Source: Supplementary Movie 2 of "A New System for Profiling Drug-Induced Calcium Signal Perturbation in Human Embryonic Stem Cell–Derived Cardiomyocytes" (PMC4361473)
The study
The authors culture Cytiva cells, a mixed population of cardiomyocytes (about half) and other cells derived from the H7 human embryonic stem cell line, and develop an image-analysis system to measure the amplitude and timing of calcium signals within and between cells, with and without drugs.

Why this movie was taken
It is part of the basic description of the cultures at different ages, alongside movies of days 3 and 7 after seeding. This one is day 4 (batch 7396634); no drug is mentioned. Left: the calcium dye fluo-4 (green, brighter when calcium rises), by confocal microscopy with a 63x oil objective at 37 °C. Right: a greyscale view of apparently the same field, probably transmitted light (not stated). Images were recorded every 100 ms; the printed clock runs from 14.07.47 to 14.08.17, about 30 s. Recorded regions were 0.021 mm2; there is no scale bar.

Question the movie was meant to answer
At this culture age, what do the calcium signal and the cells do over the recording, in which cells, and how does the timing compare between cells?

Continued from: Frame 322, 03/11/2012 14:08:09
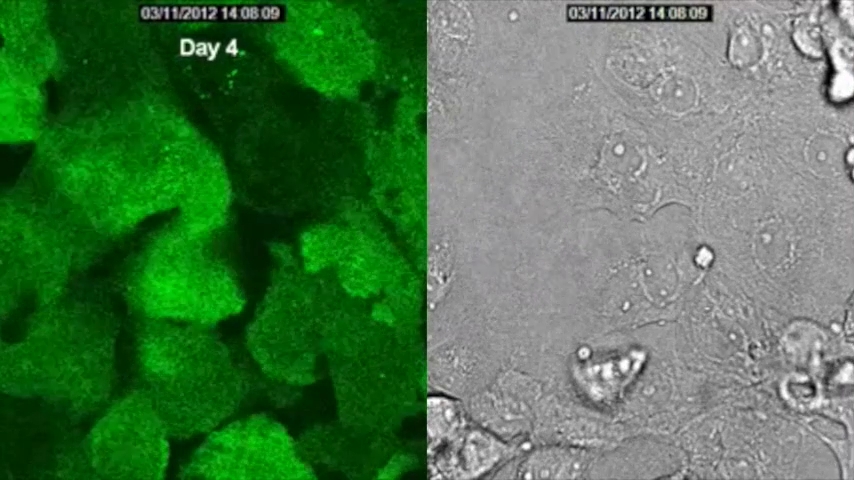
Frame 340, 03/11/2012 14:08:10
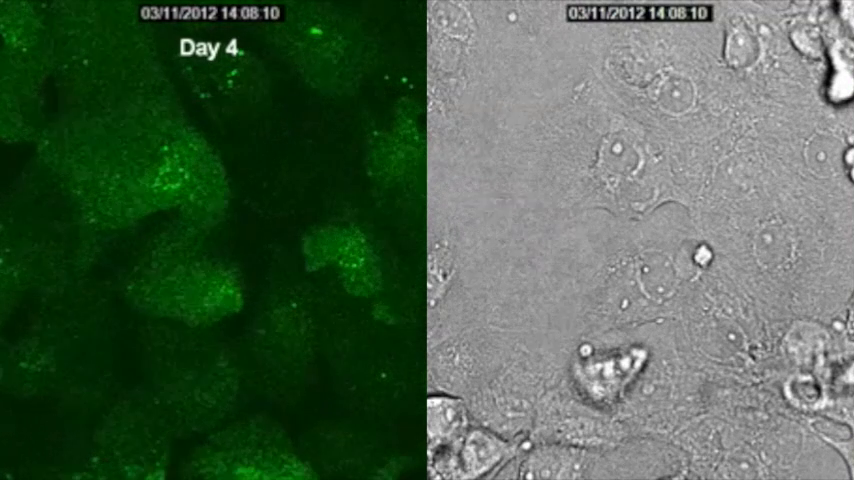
The sheet spends almost all of this interval in recovery, clearing calcium from an almost full beat; only the lowest strip begins to brighten in the final frame. The side-edge cell loses most of its diffuse fluo-4 signal within about 0.2 s and the polygonal cell soon follows, while the broad and oval cells dim over roughly a second. The broad cell's tapered extension again outlasts the darkening side-edge cell beside it, and the neck to the oval cell again fades before either body. This supports cell-specific recovery, with cell thickness affecting it locally.

The compact spot below the oval cell fades within a few tenths of a second, as its surrounding cell does. Perinuclear puncta in the broad cell instead stand out as the cytosol dims, as expected for trapped dye.

In the greyscale view, the culture relaxes. The outline above the lower-edge clump fades, and a nucleus near the oval cell, with the bright granules around it, slides back by roughly 1 µm after having moved toward the lower edge. Nucleus and granules move together, so this is cell displacement from contraction rather than a focus change altering an outline.

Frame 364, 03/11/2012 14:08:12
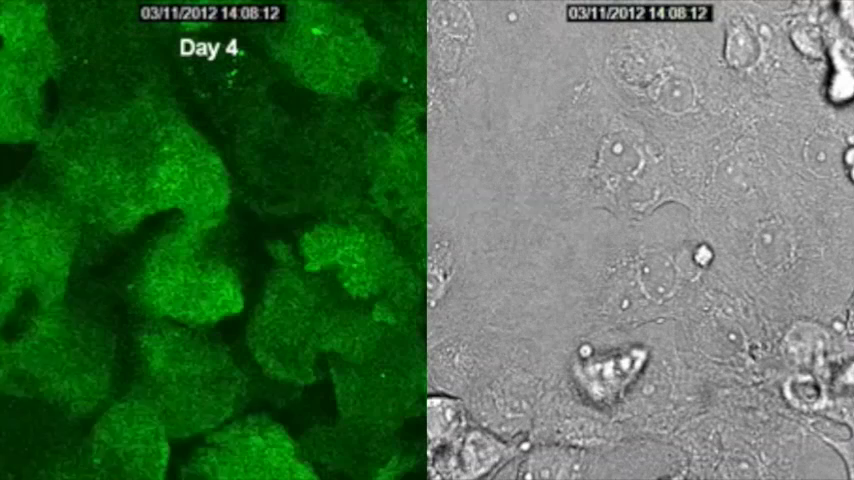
The coupled sheet fires from rest, clears a full beat and is already in the upstroke of the next, about a second and a half later, close to its usual spacing. Diffuse fluo-4 signal in the broad and oval cells falls almost to its earlier resting level between beats, again giving no sign of calcium build-up.

Recovery looks graded rather than split into fast and slow cells. The side-edge cell is already falling while the broad and oval cells are at their most even; the polygonal cell and the lower-edge cells then fall together, the oval cell follows and the broad cell lasts longest. In other work, these cultures mix cardiomyocytes with different action potential shapes, which could contribute, but calcium signal alone cannot classify them.

The dark region beside the broad cell is faintly lit in this upstroke. In the beat before, it was still partly lit when its neighbours peaked and went dark soon after, like the fastest cells.

In the greyscale view, nuclei and clumps shift and an outline appears beside the lower-edge clump just after the upstroke, then all settle, again fitting contraction.

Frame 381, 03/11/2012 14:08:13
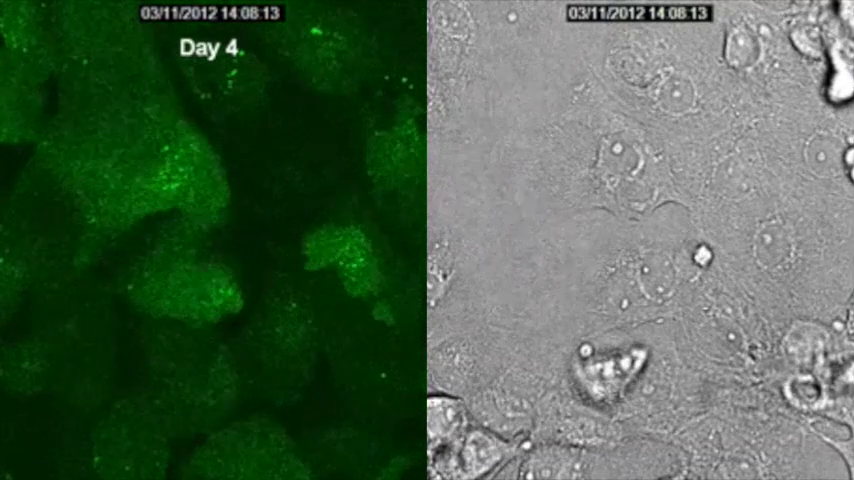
The sheet completes the beat that was rising, then spends the rest of the interval clearing calcium, with no new upstroke. The side-edge cell is already dimming when the broad and oval cells reach their peak about 0.3 s after the upstroke. The polygonal cell is nearly dark about 0.4 s after that, while the broad, oval and small angular cells still decline gradually, so the graded recovery across the sheet repeats. The compact spot below the oval cell peaks with its surroundings and then fades as quickly as they do.

In the greyscale view, the outline above the lower-edge clump is indistinct during the upstroke, clearest a few tenths of a second later as the nearby cells lose calcium, and gone late in recovery. The clump, the nuclei and the far-side clumps follow the same course, furthest from rest about 0.4 to 0.5 s after the upstroke. Shape change lagging calcium fits contraction, because crossbridges take time to build force and to detach. The bright cytosolic signal below and beside the clump belongs to cells that fire, so they or their neighbours probably carry it along.

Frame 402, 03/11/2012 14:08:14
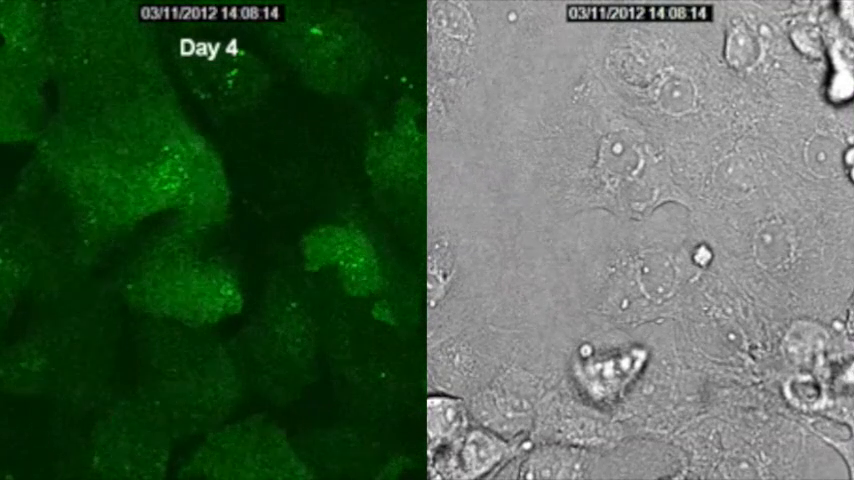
The coupled sheet fires once more from near rest, about 1.4 s after the last beat, and has nearly cleared it by the end. The broad and oval cells still sit a little above their earlier resting level, while the side-edge cell is fully dark. The side-edge, polygonal and lower cells light up together, while the oval cell is still patchy. About 0.2 s later the broad and oval cells are brighter and more even, and the side-edge cell is already dimming. The same recovery order follows, favouring stable differences in action potential length or calcium clearance.

The compact spot below the oval cell is weak while its surrounding cell is lighting up, brightest at the peak, and fades with that cell. It brightens before the greyscale structures have moved far, so contraction lifting the small round body into the confocal plane cannot account for all of it; calcium in thick cytoplasm is the simpler reading.

In the greyscale view, nuclei and clumps shift after the upstroke, an outline appears above the lower-edge clump, and both return as calcium clears, as expected for contraction.

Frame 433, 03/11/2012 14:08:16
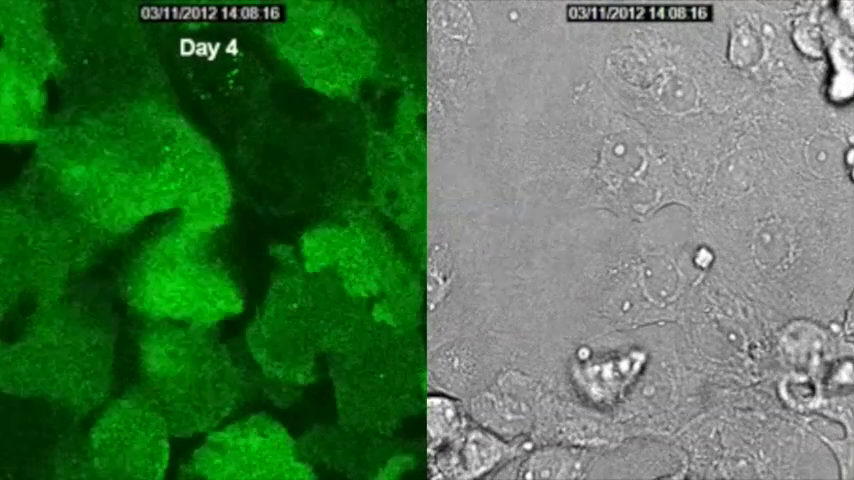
The coupled sheet fires almost at once, only about 1.2 s after the previous upstroke and its earliest beat so far, then rests and is near the peak of the next about 1.7 s later. At the early upstroke the broad cell still holds about a quarter of its usual transient, while the side-edge cell is already back at rest, so slow clearance leaves some cells short of recovery when the pause shortens. The early transient still reaches its usual peak, and after the longer pause that follows the broad cell returns to its low level, with mainly perinuclear puncta left; SERCA and the sodium-calcium exchanger appear to catch up.

In the current beat, the side-edge cell is already dimming while the broad and oval cells and the narrow neck between them are still brightening. Calcium removal in one cell therefore overlaps with net rise in its neighbours, again pointing to shared excitation but cell-specific handling.

The dark region beside the broad cell stays faintly lit through this rise and, as in the previous beat, follows the fast cells. The compact spot below the oval cell brightens along with its surrounding cell. In the greyscale view, nuclei and clumps shift and return in the early beat as much as in others, and are shifting again now.

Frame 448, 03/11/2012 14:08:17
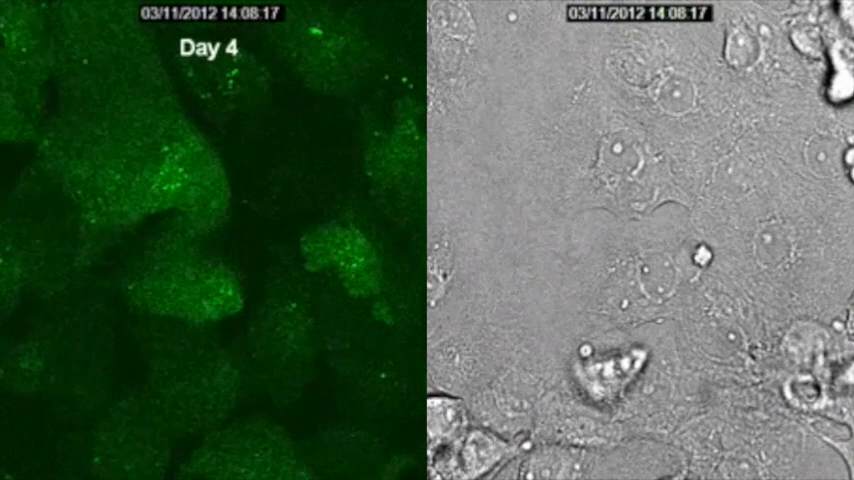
The sheet ends the recording in recovery, clearing its last full beat with no new upstroke. The oval and broad cells hold their bright state briefly, then lose much of their diffuse fluo-4 signal within a few tenths of a second and decline slowly, as before. Meanwhile the polygonal and lower cells sink almost to rest, the compact spot below the oval cell disappears with its surroundings, and the dark region beside the broad cell loses its faint signal. Puncta persist in the broad and small angular cells, as expected for trapped dye.

In the greyscale view, the last contraction reaches its furthest point and relaxes: the nuclei, the lower-edge clump, the refractile body near the oval cell and the far-side clumps return by different amounts and in different directions, which excludes stage drift.

Overall, this day-4 culture fires spontaneously as one coupled unit, with near-shared onset, a reproducible order of recovery between cells and a contraction after every beat. That order probably reflects action potential length, calcium clearance or buffering. Because cardiomyocytes can electrically couple to other cells, and passive cells can be pulled by neighbours, a shared beat alone does not identify which cells are cardiomyocytes.

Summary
This day-4 sheet beats spontaneously as one coupled unit. From 14:07:47 to 14:08:17 it fires 19 calcium transients, about 39 per minute, with spacing averaging 1.55 s and ranging from 1.2 to 1.9 s without a trend. In most cells fluo-4 rises within about 0.1–0.3 s and falls over roughly a second. This fits an action potential spreading through gap junctions, calcium entry and release, then removal by SERCA and the sodium-calcium exchanger; the movie does not test these molecules.

Calcium returns near rest between beats, with no progressive build-up. The level left before an upstroke follows the preceding pause: lowest after 1.9 s, and about a quarter of a transient in the broad cell after the shortest, 1.2 s.

Cells recover in a repeated order, with half of the signal lost about 0.4 s after the upstroke in the side-edge cell, 0.5 s in the polygonal and lower cells, 0.6 s in the oval cell and 0.7 s in the broad cell. Every beat is followed by contraction: nuclei and clumps shift by roughly 1 µm, if the field is the stated area, furthest about 0.4 s after the upstroke, and return within about a second.

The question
The movie answers most of it. It clearly shows repeated, nearly simultaneous transients across most visible cells: compare the lit sheet at 14:07:56 and 14:08:02 with recovery at 14:08:10 and 14:08:17. The dark region beside the broad cell is dim but rises about as much relative to rest, with a fast time course. Recovery differs reproducibly, as at 14:08:16, when the side-edge cell dims while the broad and oval cells still brighten. Contraction is clear wherever the greyscale view has texture, because structures move in different directions each beat.

Onset order is not resolved. The lit border seen in some upstrokes runs straight across the field and changes level from beat to beat, as line-by-line scanning would produce. Without a lineage marker, cardiomyocytes cannot be told from coupled or passively pulled neighbours, and raw brightness cannot compare calcium amplitudes between cells. In the companion recordings, the day-3 field shows no shared transient and the day-7 field beats about every 1.4 s, but these are single fields.

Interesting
First, neighbouring cells share a beat but recover at different rates, with a sharp change where the broad cell's extension meets the side-edge cell. This could mean different action potential length, SERCA or exchanger activity, or buffering. I am confident of the difference, not its cause. Simultaneous voltage and ratiometric calcium imaging, then SERCA or exchanger inhibition, with staining of the same cells, would test it.

Second, beat intervals vary by several hundred milliseconds without an obvious trend. The pacemaker may fluctuate, or excitation may sometimes arrive late from outside the field. I am sure of the variation, unsure of its origin. Longer wide-field recordings with pacing or HCN block would help.

Third, oval patches in the cell below the oval one and in the cell at the lower side edge fill after their surrounding cytoplasm and empty after it in every beat. They are probably nuclei, since nuclear calcium in other cardiomyocytes rises with a delay and decays slowly (PMC6373492). The bright compact spot below the oval cell instead follows its surroundings, so thick cytoplasm is likelier there. A nuclear stain and a nuclear-targeted calcium sensor, with blebbistatin to stop motion, would test this.

